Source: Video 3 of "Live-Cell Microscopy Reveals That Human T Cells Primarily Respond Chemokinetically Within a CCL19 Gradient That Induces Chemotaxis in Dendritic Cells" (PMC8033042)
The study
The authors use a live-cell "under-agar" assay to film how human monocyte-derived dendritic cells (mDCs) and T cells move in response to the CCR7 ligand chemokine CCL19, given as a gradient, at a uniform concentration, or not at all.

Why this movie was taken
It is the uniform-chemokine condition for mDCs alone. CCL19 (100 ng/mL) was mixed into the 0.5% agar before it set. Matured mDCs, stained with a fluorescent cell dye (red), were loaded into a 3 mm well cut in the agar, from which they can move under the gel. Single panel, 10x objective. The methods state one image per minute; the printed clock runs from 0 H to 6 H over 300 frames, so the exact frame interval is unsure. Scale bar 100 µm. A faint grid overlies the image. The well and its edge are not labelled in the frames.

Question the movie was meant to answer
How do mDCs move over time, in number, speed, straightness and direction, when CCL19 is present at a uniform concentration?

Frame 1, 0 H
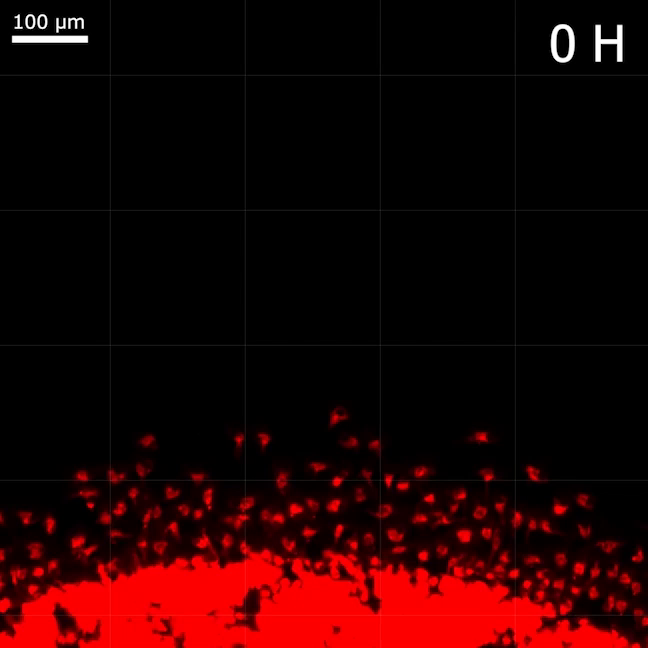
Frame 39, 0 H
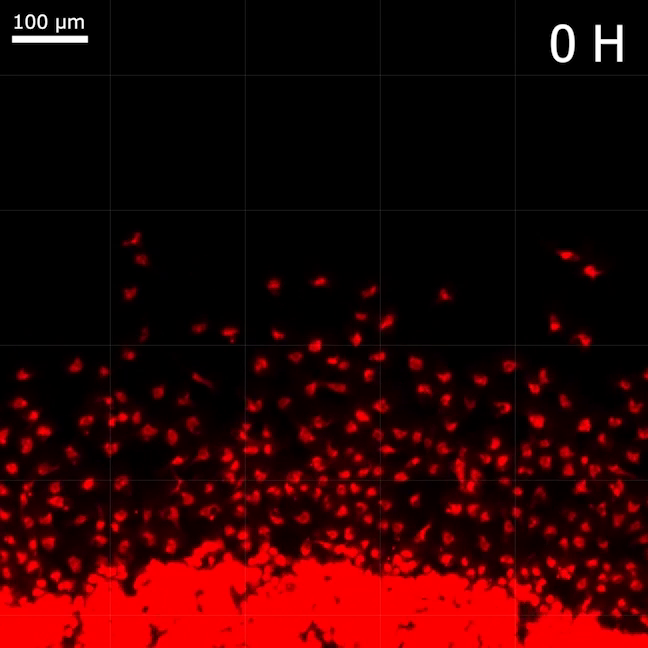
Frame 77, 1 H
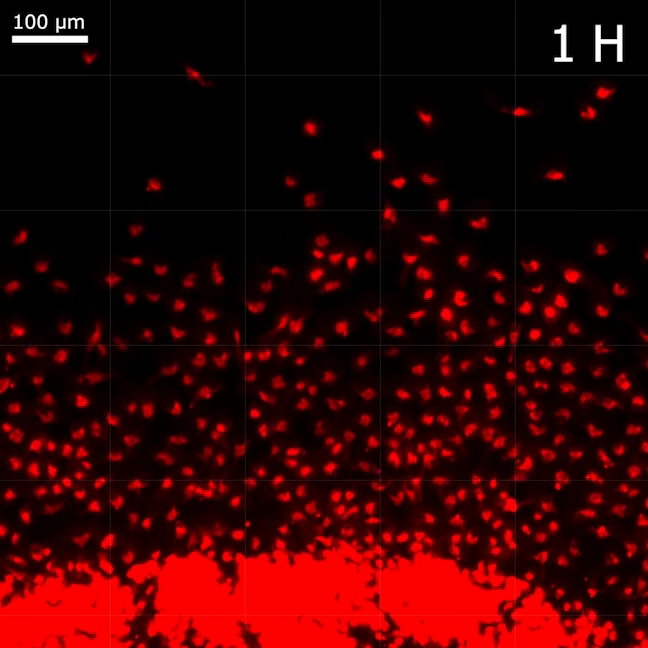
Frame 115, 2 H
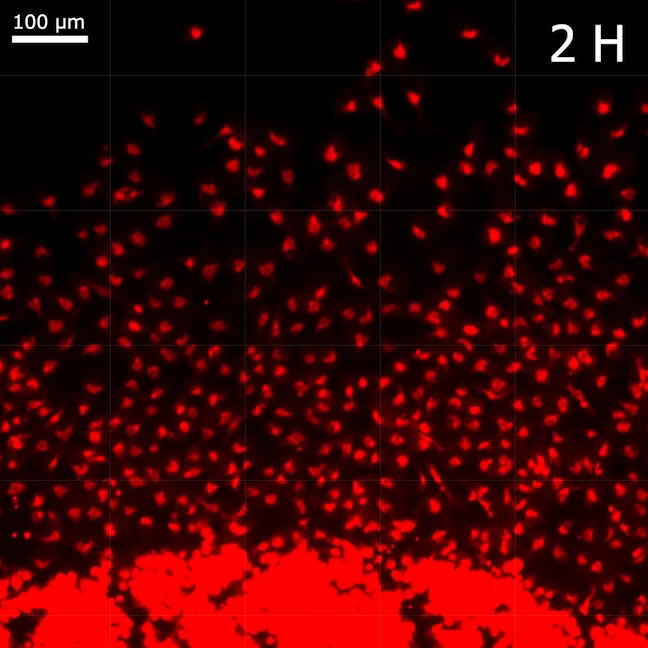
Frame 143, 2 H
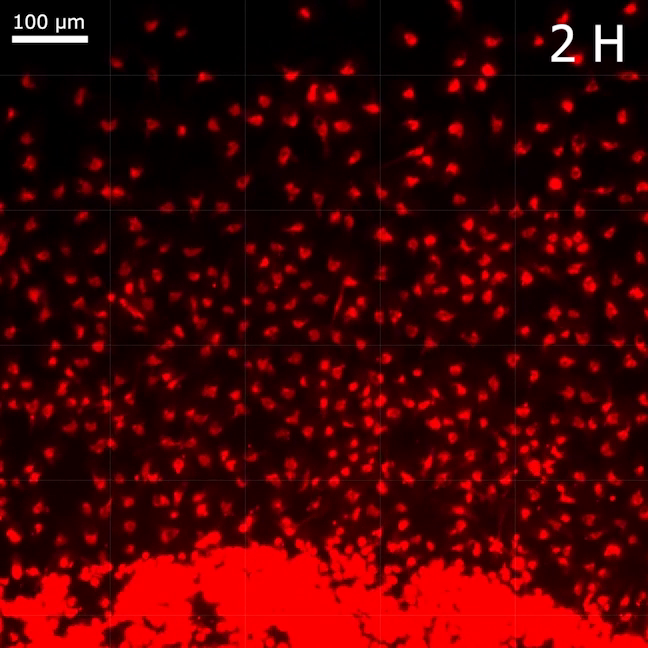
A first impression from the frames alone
Outward direction collapses while crawling speed hardly changes, with no imposed gradient. Seen (tracking in the notes): the share of stretches gaining outward ground falls from about 99% to 65%, and outward drift from 3.3 to 0.9 µm/min, while crawling speed stays near 3.7-3.9 µm/min. Followers are as aligned as leaders at first. Inference: motility and steering are separable here. Uniform CCL19 seems to sustain the motor, while a temporary, self-generated or density-based cue could set direction.

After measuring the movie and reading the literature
"Uniform" chemokine movie: early outward steering that fades
In one movie of human dendritic cells in agar meant to hold the same chemokine level everywhere, the cells first crawl almost straight away from their well and lose that direction over hours while hardly slowing, which may mean this control begins with a hidden, fading gradient that nobody measured.

What drives direction here is untested: CCL19 was never imaged or varied. What is seen is clear. Dendritic cells leaving a well under agar containing CCL19 throughout first move almost straight outward. Drift falls from 3.8 to 0.9 µm/min and the cosine to outward from 0.95 to 0.26 over six hours, while pooled speed falls 15%. Of 82 cells followed through an early and a later period, 95% became less outward while keeping their speed (median ratio 1.00). Matching without linking agrees; a coarser displacement histogram did not, and I set it aside without a simulated check.

The obvious simple account is a persistent walk out of a reflecting well. I simulated it. Its best case gave cosines of 0.60 and 0.42 in the first two windows against 0.86 and 0.77 observed, so early steering is needed. Cells heading sideways do turn back outward, at 0.10 per minute early, above all unsteered simulations. The late rate, 0.03, is not clearly above the simulated floor, so late outward motion may be geometry. Turning also becomes noisier, so loss of persistence probably contributes. Short-range repulsion is present but constant and does not replace the outward term.

The one other uniform-CCL19 movie repeats the decline, 0.79 to 0.22, and two imposed-gradient movies stay aligned longer. The control without CCL19 is less directed, 1.06 against 2.60 µm/min at 1-2 h, but it also declines, as the paper's own Fig. 1E shows, and it has the fewest cells. So dependence on CCL19 is suggested, not established.

My best guess is that the well begins as a CCL19 sink: no CCL19 is mentioned in the loading medium. A diffusion sketch gives the right sign and an hours-long life, but fades too steeply and predicts weaker guidance at the front, whereas leaders match followers. Uptake through CCR7 is possible; a travelling self-made front predicts undirected followers, which is not seen early. Uptake by cells inside the well cannot be told from dilution.

The paper already plots falling straightness at constant speed and separates motility from direction. It does not report early outward steering in this control, starts Fig. 4 after the first hour, and subtracts the uniform displacement as a baseline. Directed motion in uniform attractant is known in other cells. What is left is a probable caution about this control, testable by adding CCL19 to the well or imaging it.

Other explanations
(1) Persistent walk from a reflecting well, the stated refuter: run with measured speeds and entry times; the most favourable version gives cosine 0.60, 0.42 in the first two windows against 0.86, 0.77. As sole cause <5%; it plausibly explains most of the late outward bias (simulated 0.11-0.24; data 0.28). One run per setting, parameters hand-set. (2) Falling persistence: turn cosine drops 0.84 -> 0.54 in the data, more than in my hand-set decaying-bias walk (0.80 -> 0.72), so noisier turning probably contributes besides weaker steering. Time-varying persistence was not simulated; but unsteered walks with persistence above the early data (0.88) still start too low. About 30% as a contributor. (3) Self-generated gradient by uptake, about 25% as main cause: for, faster decay in sparser Video 7; against, followers as aligned as leaders, unlike a check. Uptake by cells in the well would look like dilution, so the origin is undecided. (4) Crowding, contact repulsion or a secreted repellent, about 20%: short-range repulsion is detected but constant (0.028-0.039, SE 0.007-0.010) and the outward term survives beside it (0.081 -> 0.022); long-range repulsion untested. (5) CCR7 desensitisation: not tested, not excluded. (6) Tracking error <5%.

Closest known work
Nearest opened: PMC4794234 (passages): Dictyostelium under agarose in initially uniform folate move outward by degrading it, and the directed fraction decays. Same: assay, directed motion in nominally uniform attractant, decay. Differs: directed leaders with undirected rear; cell and ligand. Left as new: human mDCs and CCL19, followers as aligned as leaders, and constant speed in the same cells. PMC4196730 (passages): melanoma cells disperse by breaking down uniform LPA; contact inhibition rejected there. PMC9395945 (passages): mouse DCs lose direction within about 20 s of a switch to uniform CCL19, suggesting a continuing cue here. PMC9234131 (passages): CCL19 versus dextran gradients in DC chambers. NOT opened: Alanko et al. 2023, Science Immunology (CCR7 as sensor and sink for CCL19), recalled from memory; not found by title, guessed id unavailable. If recalled correctly, even directed DC motion in uniform CCL19 is known.

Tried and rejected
Lag-5 displacement histogram gave outward drift of only 1.38, 1.52, 1.36, 1.08, 1.13, 0.49 µm/min and fraction outward 0.65 -> 0.62, contradicting the tracks. I set it aside because displacement is close to cell spacing; that reason was not tested on simulated data. Lag-2 mutual matching agrees with the tracks. Steering by distance was too noisy to tell a broad from a front-local cue. The steering estimator is not unbiased: unsteered walks give up to 0.054 early at low persistence. Simulated bias curves were hand-set, not fitted. Video 1's speed (6.5 µm/min) differs from other movies and its first hour (46 stretches) is unusable. Not possible here: CCL19 imaging, dose or cell-number series, CCL19 in the well.

